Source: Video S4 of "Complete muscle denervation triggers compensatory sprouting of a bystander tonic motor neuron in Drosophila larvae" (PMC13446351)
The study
The authors remove or silence identified motor neurons in Drosophila larvae and ask how a spared neighbour, MN1, and the body-wall muscles respond. They focus on the dorsal-longitudinal muscles 1, 2, 9 and 10. Each normally receives one tonic motor neuron of its own (MN1, MN2, MN9 or MN10) plus a shared phasic neuron, MN-Is.

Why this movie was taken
It is one of a set comparing muscle activity between genotypes in intact, forward-crawling third-instar larvae. Here CQ-LexA and 27E09-LexA (Is) drive the light-gated chloride channel GtACR1 in MN2, MN9, MN10 and MN-Is; the larva was fed ATR, so light silences these neurons acutely. MN1 is not targeted. Muscles express the calcium sensor GCaMP6f (44H10 enhancer), which brightens when calcium rises. A text card precedes a single view of the body wall, apparently in false colour from dark blue (low) to red (high). 5× objective; frame interval and scale bar length not stated.

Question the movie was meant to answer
Which body-wall muscles, and which of muscles 1, 2, 9 and 10 in particular, show calcium signals during crawling when these neurons are silenced?

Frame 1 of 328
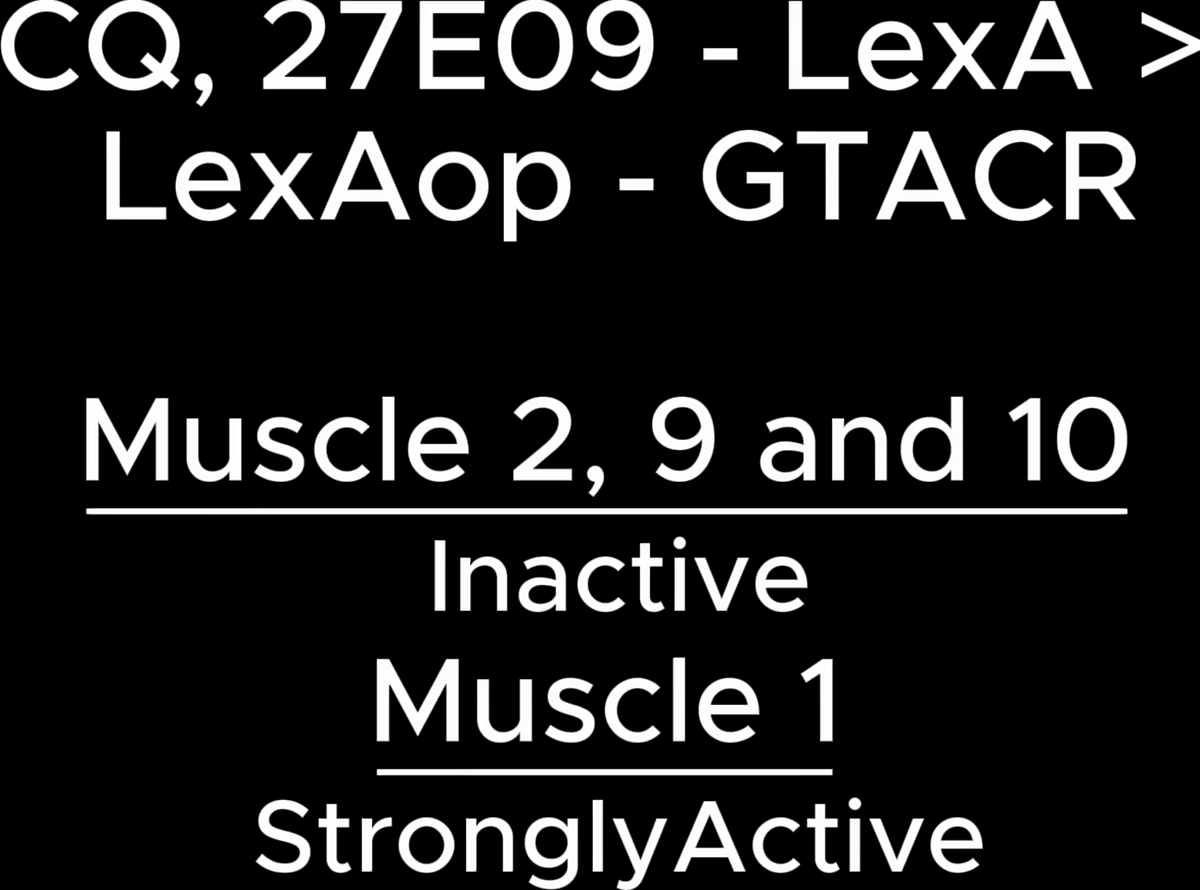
Each half-segment of the larval body wall carries about 30 muscles, each a single multinucleate fibre, and forward crawling normally recruits them in a contraction wave that travels from tail to head. Motor neurons in the ventral nerve cord release glutamate onto these fibres. The resulting depolarisation opens voltage-gated calcium channels, and calcium from outside and from the sarcoplasmic reticulum drives contraction, so GCaMP6f should report each fibre's recruitment, though more slowly than the voltage change itself.

Muscles 1, 2, 9 and 10 each normally combine a private tonic input with the shared phasic MN-Is. Light-gated chloride flux through GtACR1 should clamp MN2, MN9, MN10 and MN-Is below spike threshold. Muscles 2, 9 and 10 should then lose both inputs, while muscle 1 loses MN-Is but keeps MN1. Because silencing is acute, the neurons and their synapses remain in place, so the test is whether MN1 alone can drive its muscle, and whether its neighbours stay quiet as the wave passes.

No tissue is visible yet: the opening card gives the genotype and the authors' reading, muscles 2, 9 and 10 "inactive" and muscle 1 "strongly active". That is a claim to check against the coming calcium signals, and the larva's state is still unknown.

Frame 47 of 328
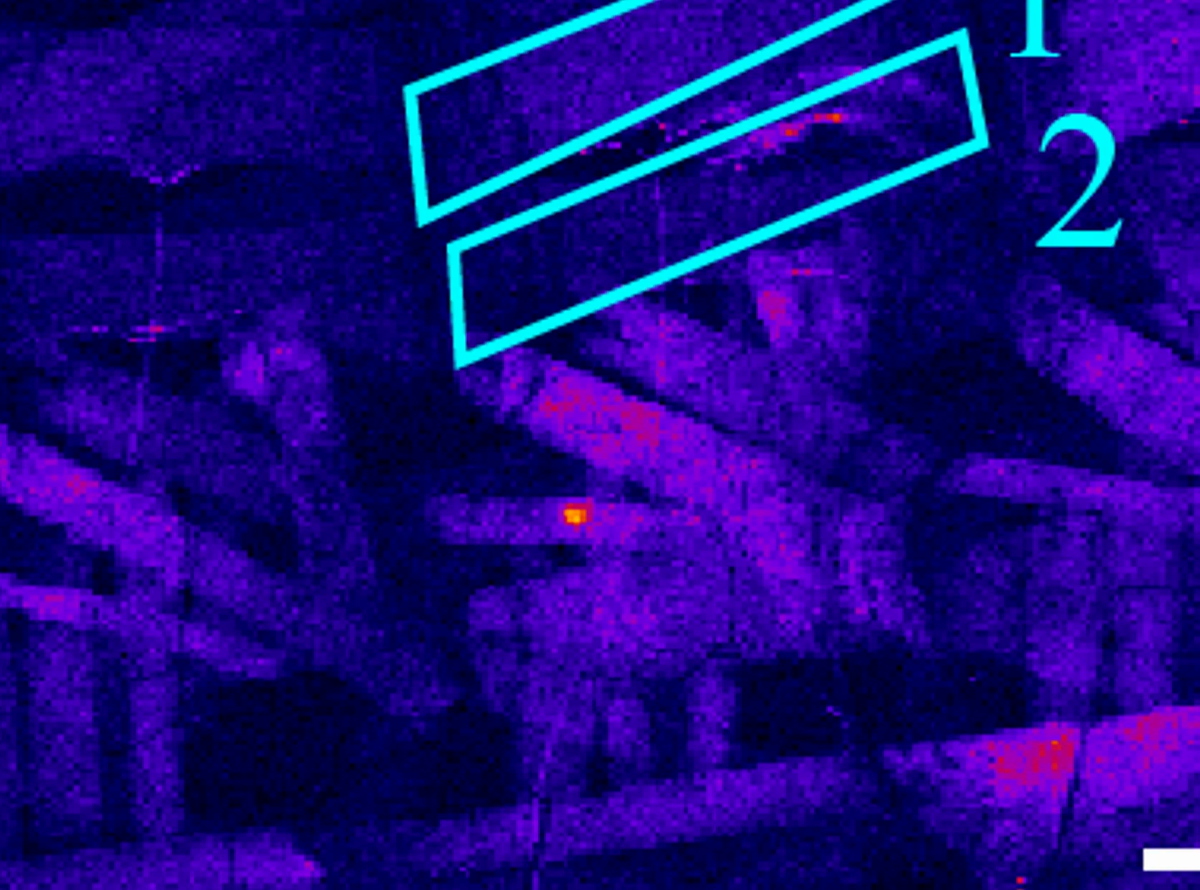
The body wall now comes into view, and its muscles appear to be between strong contractions or only weakly recruited. Repeating sets of fibres from neighbouring segments show mostly low-to-moderate GCaMP6f signal, with no fibre bright along its whole length. Muscle 1 and muscle 2, outlined in one hemisegment, are both dim, muscle 1 perhaps slightly brighter. That does not yet separate them: MN1 probably needs central drive from the crawling wave before it fires enough to raise calcium, so a quiet muscle 2 cannot be credited to GtACR1 while muscle 1 is quiet too.

Oblique and more ventral fibres glow somewhat more, which could reflect weak activity or simply sensor level and fibre thickness. The compact bright spot on a thin fibre and the streaks between muscles 1 and 2 are too local to count as whole-fibre recruitment; their source is unclear. Muscles 9 and 10 are not outlined, so their state remains untested.

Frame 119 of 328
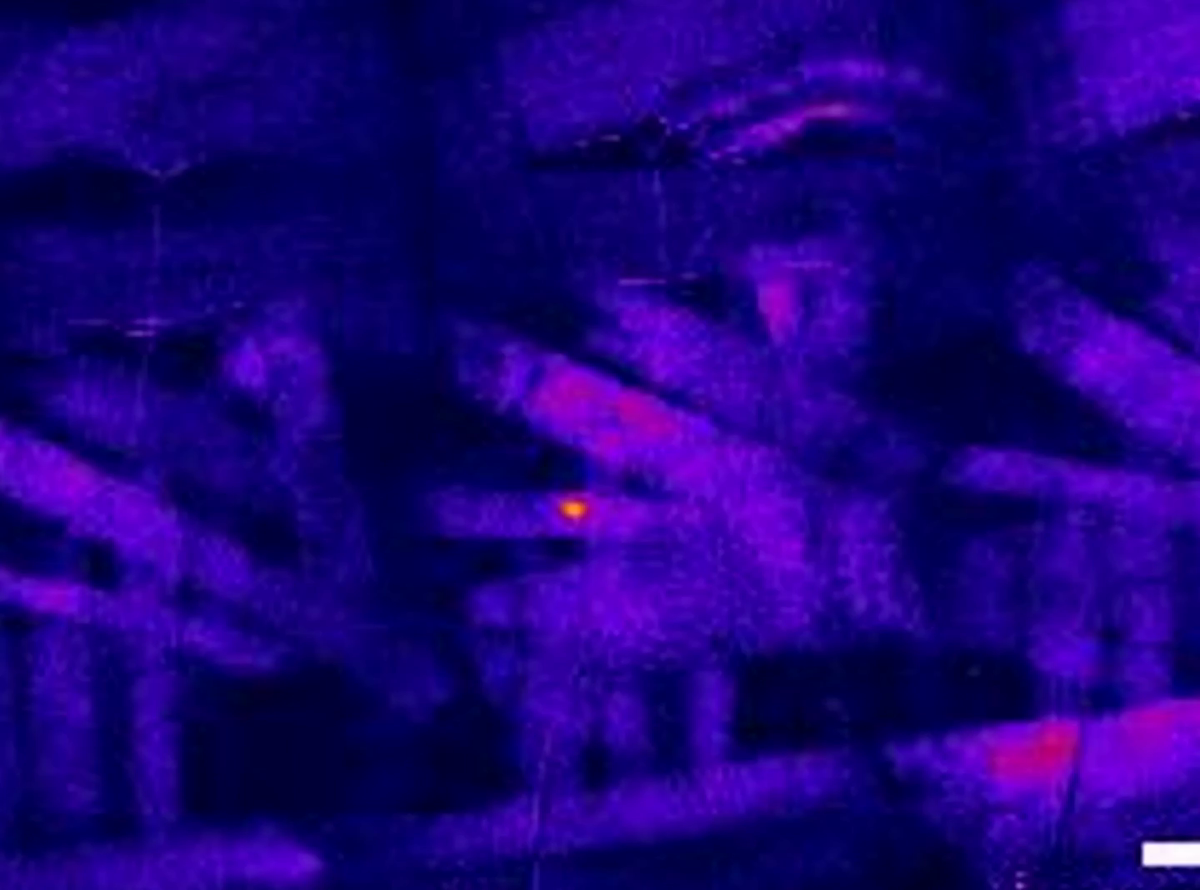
The muscles stay at rest, or nearly so: no fibre gains calcium along its length and none shortens. Even the fine speckle of the GCaMP6f signal repeats while the outlines change, so this is probably one held image and the quiet says nothing about how long the muscles stayed silent. By the end the outlines are gone and the texture is smoother, but the fibres have barely moved and there is no sign of a wave.

The outlines now place muscles 9 and 10 across much of the same area as muscles 1 and 2, at a different angle. In third-instar larvae, 1 and 2 lie internal to 9 and 10, so here their fluorescence can mix. Muscle 10's area is dim and muscle 9's slightly brighter, so my earlier hint that muscle 1 outshone muscle 2 could instead reflect muscle 9's baseline. When the wave comes, fibre angle and the direction of shortening should help separate the layers.

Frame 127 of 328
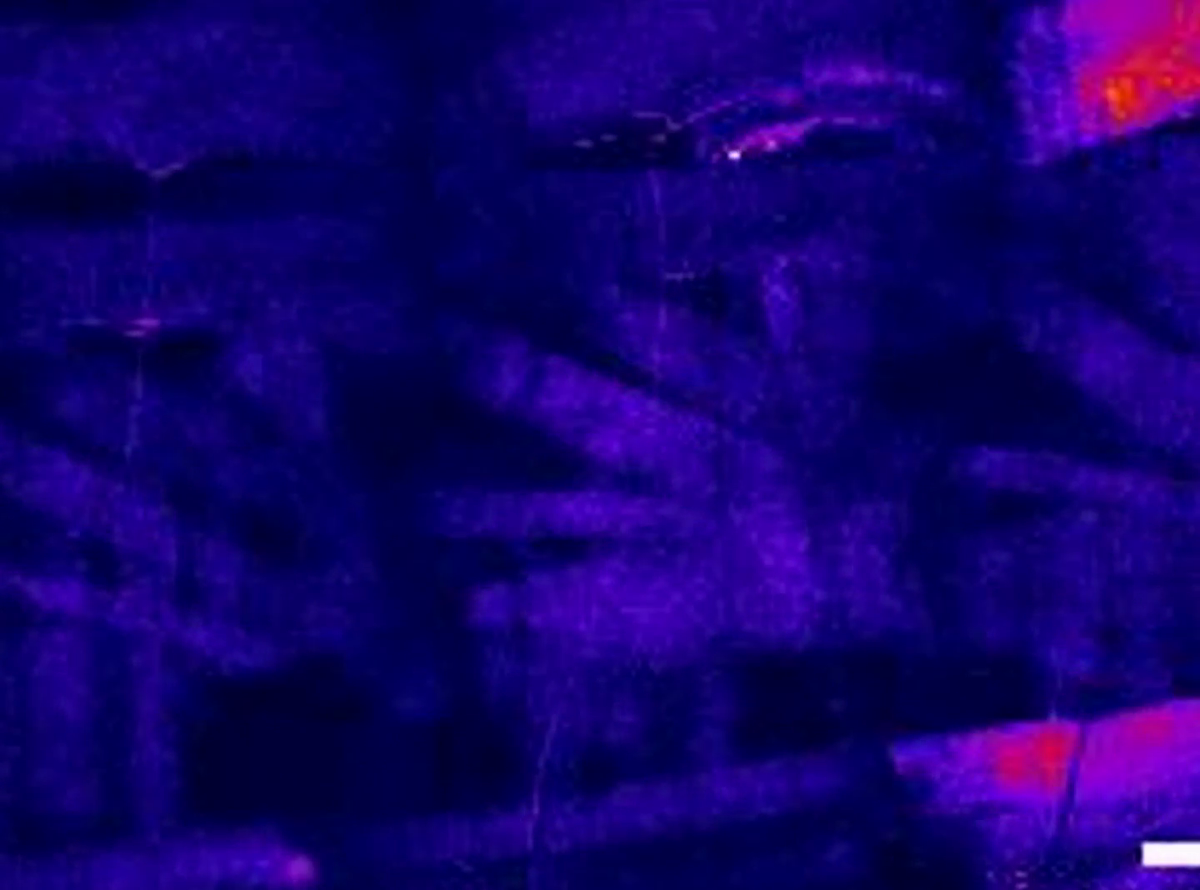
The neighbouring segment at the view's edge is starting to activate while the middle and opposite hemisegments grow quieter. There, one dorsal fibre's GCaMP6f signal climbs stepwise from low to high, and the ventral longitudinal fibre of the same segment brightens modestly. This probably marks an approaching contraction wave; if the larva is crawling forward, that side is toward the tail. Little shortening is visible yet, as expected if calcium rises before force.

Meanwhile the oblique, lateral and transverse fibres fade together, as does the bright spot on the thin fibre. Because the edge fibres brighten at the same time, this is not simply overall dimming; calcium is probably being pumped back into the sarcoplasmic reticulum after an earlier contraction. So part of the oblique fibres' earlier glow was probably residual calcium, not just sensor level.

The bright dorsal fibre could be muscle 1, driven by spared MN1, but it is cut off and unlabelled. In the previously outlined hemisegment, all four dorsal muscles remain dim, so their test is still to come.

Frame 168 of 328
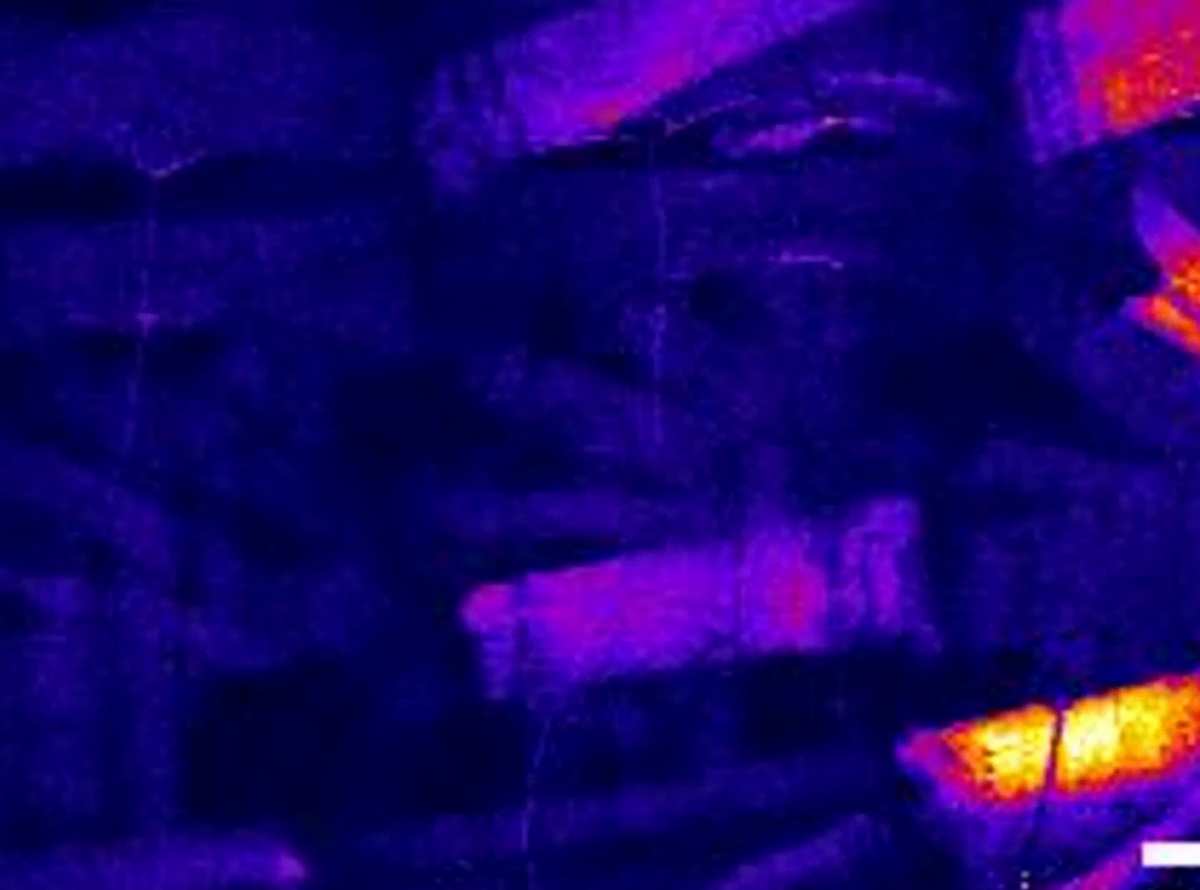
The contraction wave has now reached the middle segment, where one dorsal fibre is recruited without its neighbours. Above the streaks, the fibre that fills muscle 1's earlier outline, at muscle 1's angle, goes from near-dark to clearly raised GCaMP6f, mostly in the last few frames. The areas of muscles 2 and 9 that it does not cover stay at baseline, and muscle 10's area has barely changed. MN1 is probably driving its muscle alone, with GtACR1 holding the other inputs silent, although the neighbours could still follow late.

The premotor network evidently still drives other motor pools: a lateral fibre in this hemisegment fades to near-dark, then starts rising slightly before muscle 1. In the neighbouring segment, the ventral longitudinal fibre climbs to very high calcium and oblique fibres join, while the dorsal fibre plateaus and dips slightly.

The farthest segment remains quiet, so recruitment passes segment by segment, headward if the crawl is forward. Shortening is still slight, so calcium leads force.

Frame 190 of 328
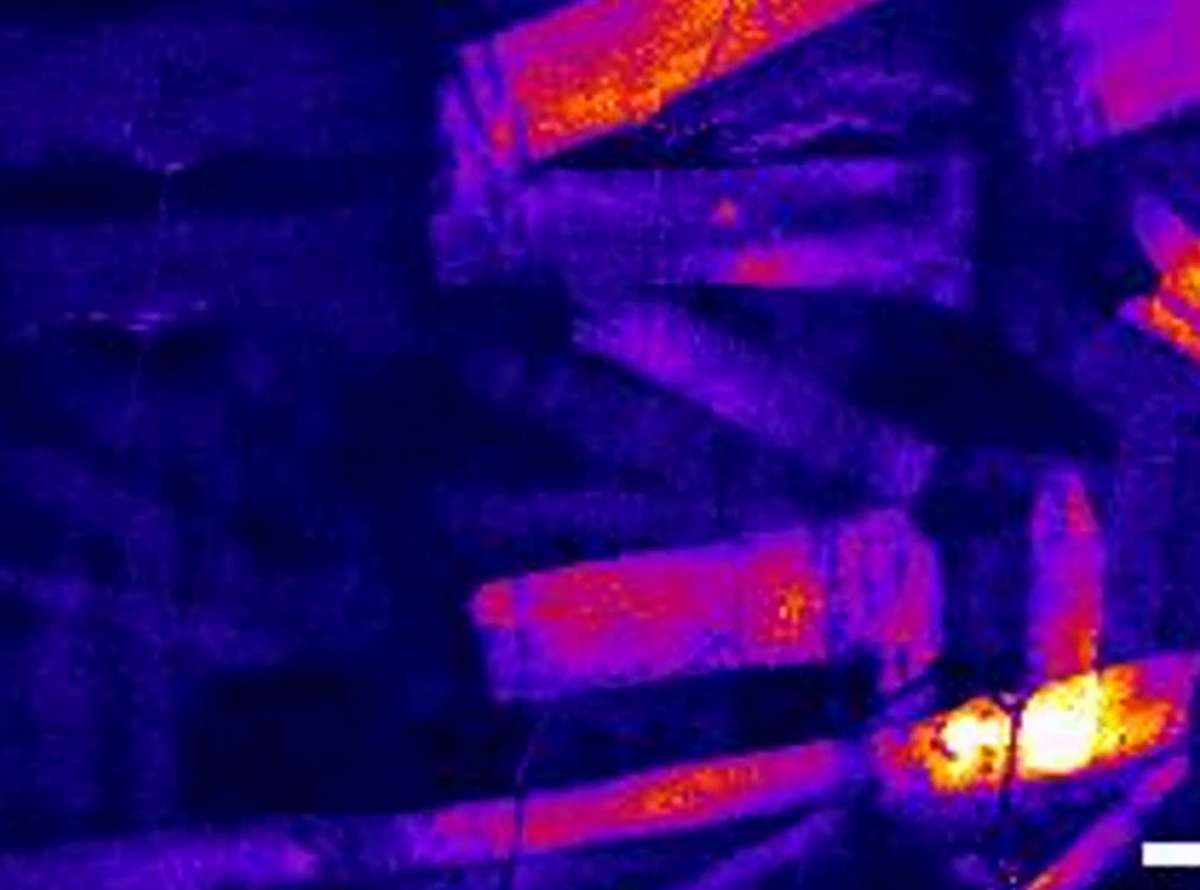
The wave now spreads through the middle segment while its crest begins to leave the neighbour's dorsal muscles. The fibre I take to be muscle 1 climbs to high calcium early in this interval, then plateaus, as the neighbouring dorsal fibre fades. MN1 drive to successive segments would explain this handover.

A second dorsal fibre then brightens, at first barely and later clearly, but gains only about a fifth as much signal as muscle 1. It fills the earlier outline of muscle 10 and lies at muscle 10's angle, with a hot patch along its ventral edge; the parts of muscles 2 and 9 that lie clear of muscles 1 and 10 stay at baseline. So muscle 10 appears weakly recruited, probably because MN10 or MN-Is is not fully silenced in this hemisegment, although nothing here reports those neurons directly.

Muscle 1 also starts before this segment's ventral longitudinal fibre, which now rises strongly, and before an oblique fibre that joins only at the end. In untreated second-instar larvae crawling forward, muscle 1 belongs to a later group than muscles 2 and 10 (PMC6994239), so MN1 may be firing unusually early.

In the neighbour, a transverse fibre brightens after the longitudinals, matching the lag known from normal crawling. That segment's very bright ventral fibre shifts toward the middle segment, so force is probably now following calcium. The farthest segment stays quiet.

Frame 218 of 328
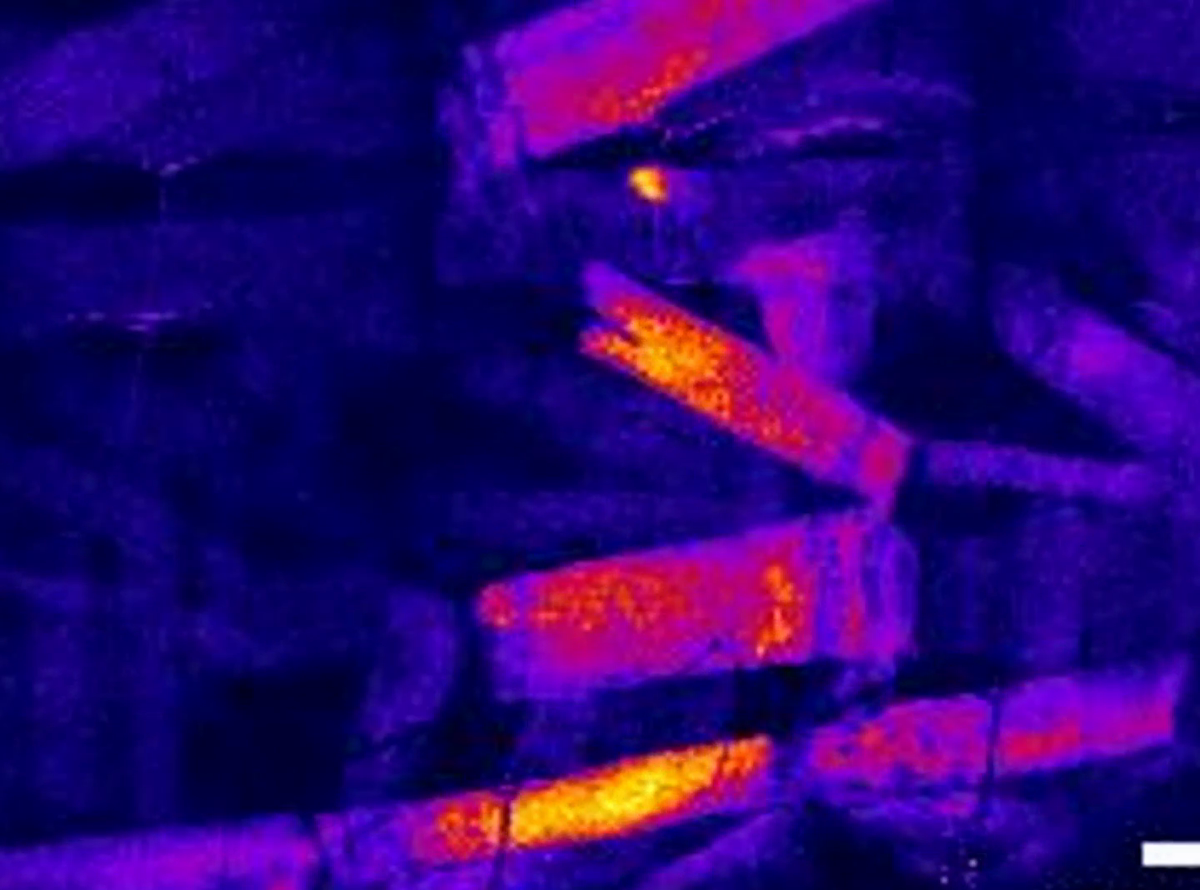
The wave is handing over from the neighbouring segment to the middle one, and calcium is now visibly turning into force. The middle segment's ventral longitudinal fibre climbs to high GCaMP6f signal and shortens by roughly a fifth, while the neighbour's dims steeply from its peak and lengthens. Their shared border moves toward the middle segment, probably because contracting muscle stretches its relaxing partner.

The oblique fibre rises abruptly and stays high; a steep, nearly transverse fibre beside it appears later, again after the longitudinals. These untargeted motor pools are evidently working.

The fibre I take to be muscle 1 is past its peak but still clearly raised. Muscle 10's weak signal peaks early in this interval and has lost about half its gain by the end, while the exposed parts of muscles 2 and 9 never rise. Silencing therefore looks strong for muscles 2 and 9 but incomplete for muscle 10 here. A compact bright spot over muscle 10 drifts independently of the fibre, so it does not report recruitment.

In the farthest segment, dorsal and ventral signals just begin to rise.

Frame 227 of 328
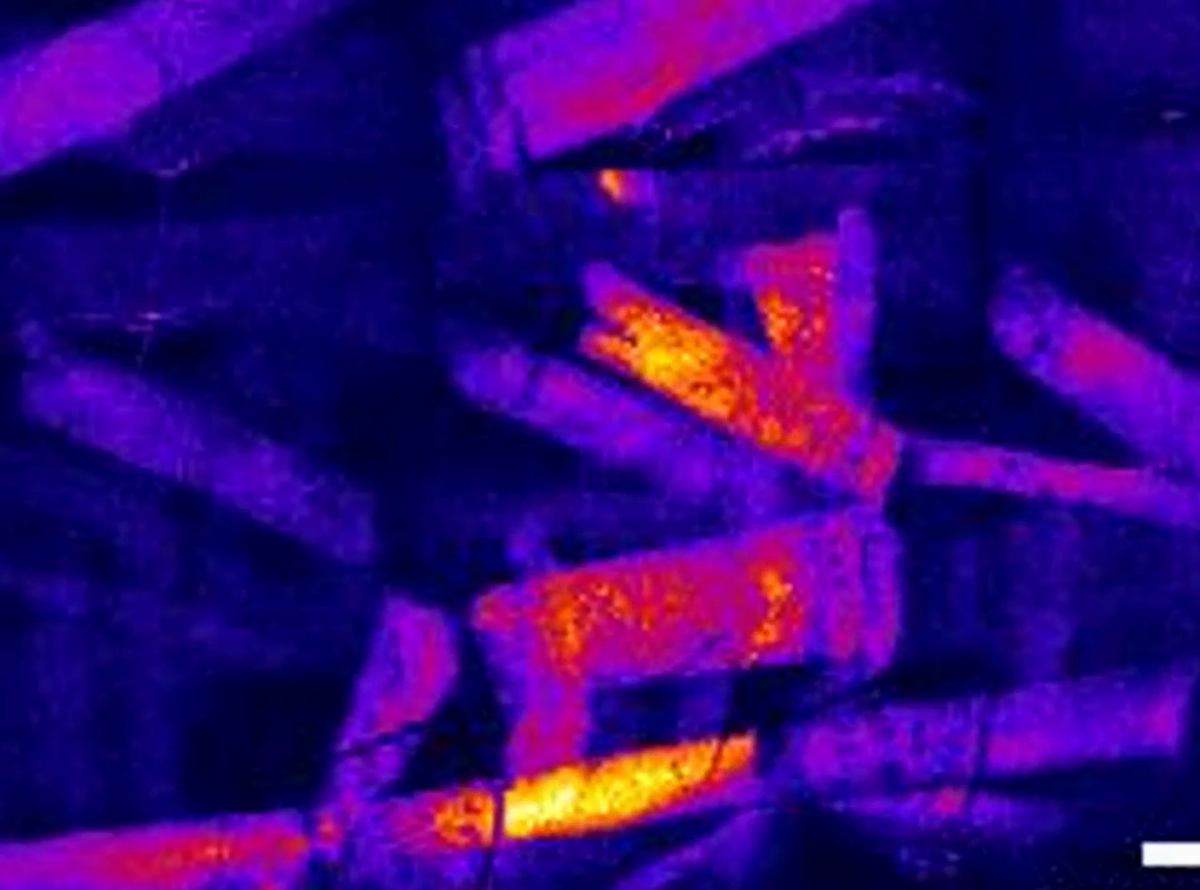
The wave's front now enters the farthest segment while the middle segment recruits its later muscle groups. In the farthest segment, the ventral longitudinal fibre brightens steadily and the dorsal fibre more sharply at the end. This dorsal fibre matches the one I take to be muscle 1, and the areas just below it, where muscles 2, 9 and 10 should lie, stay dark. That repeats the selective pattern expected if MN1 drives its muscle alone.

In the middle segment, the presumed muscle 1 stays raised while muscle 10's weak signal fades further. A transverse fibre climbs strongly and a thin neighbour joins it, supporting the lag behind the longitudinals. A second, more ventral oblique fibre also appears there at the end.

At nearly the same moment the farthest segment shows its first oblique fibre. By position this is the counterpart of the middle segment's first oblique, which began more than 30 frames earlier, and the ventral longitudinals are separated by a similar delay. The same motor programme is therefore probably being repeated one segment on, rather than driven in both segments at once.

In the neighbouring segment, the ventral longitudinal fibre keeps dimming while oblique and lateral fibres brighten, so segments overlap in activity. Shortening adds little.

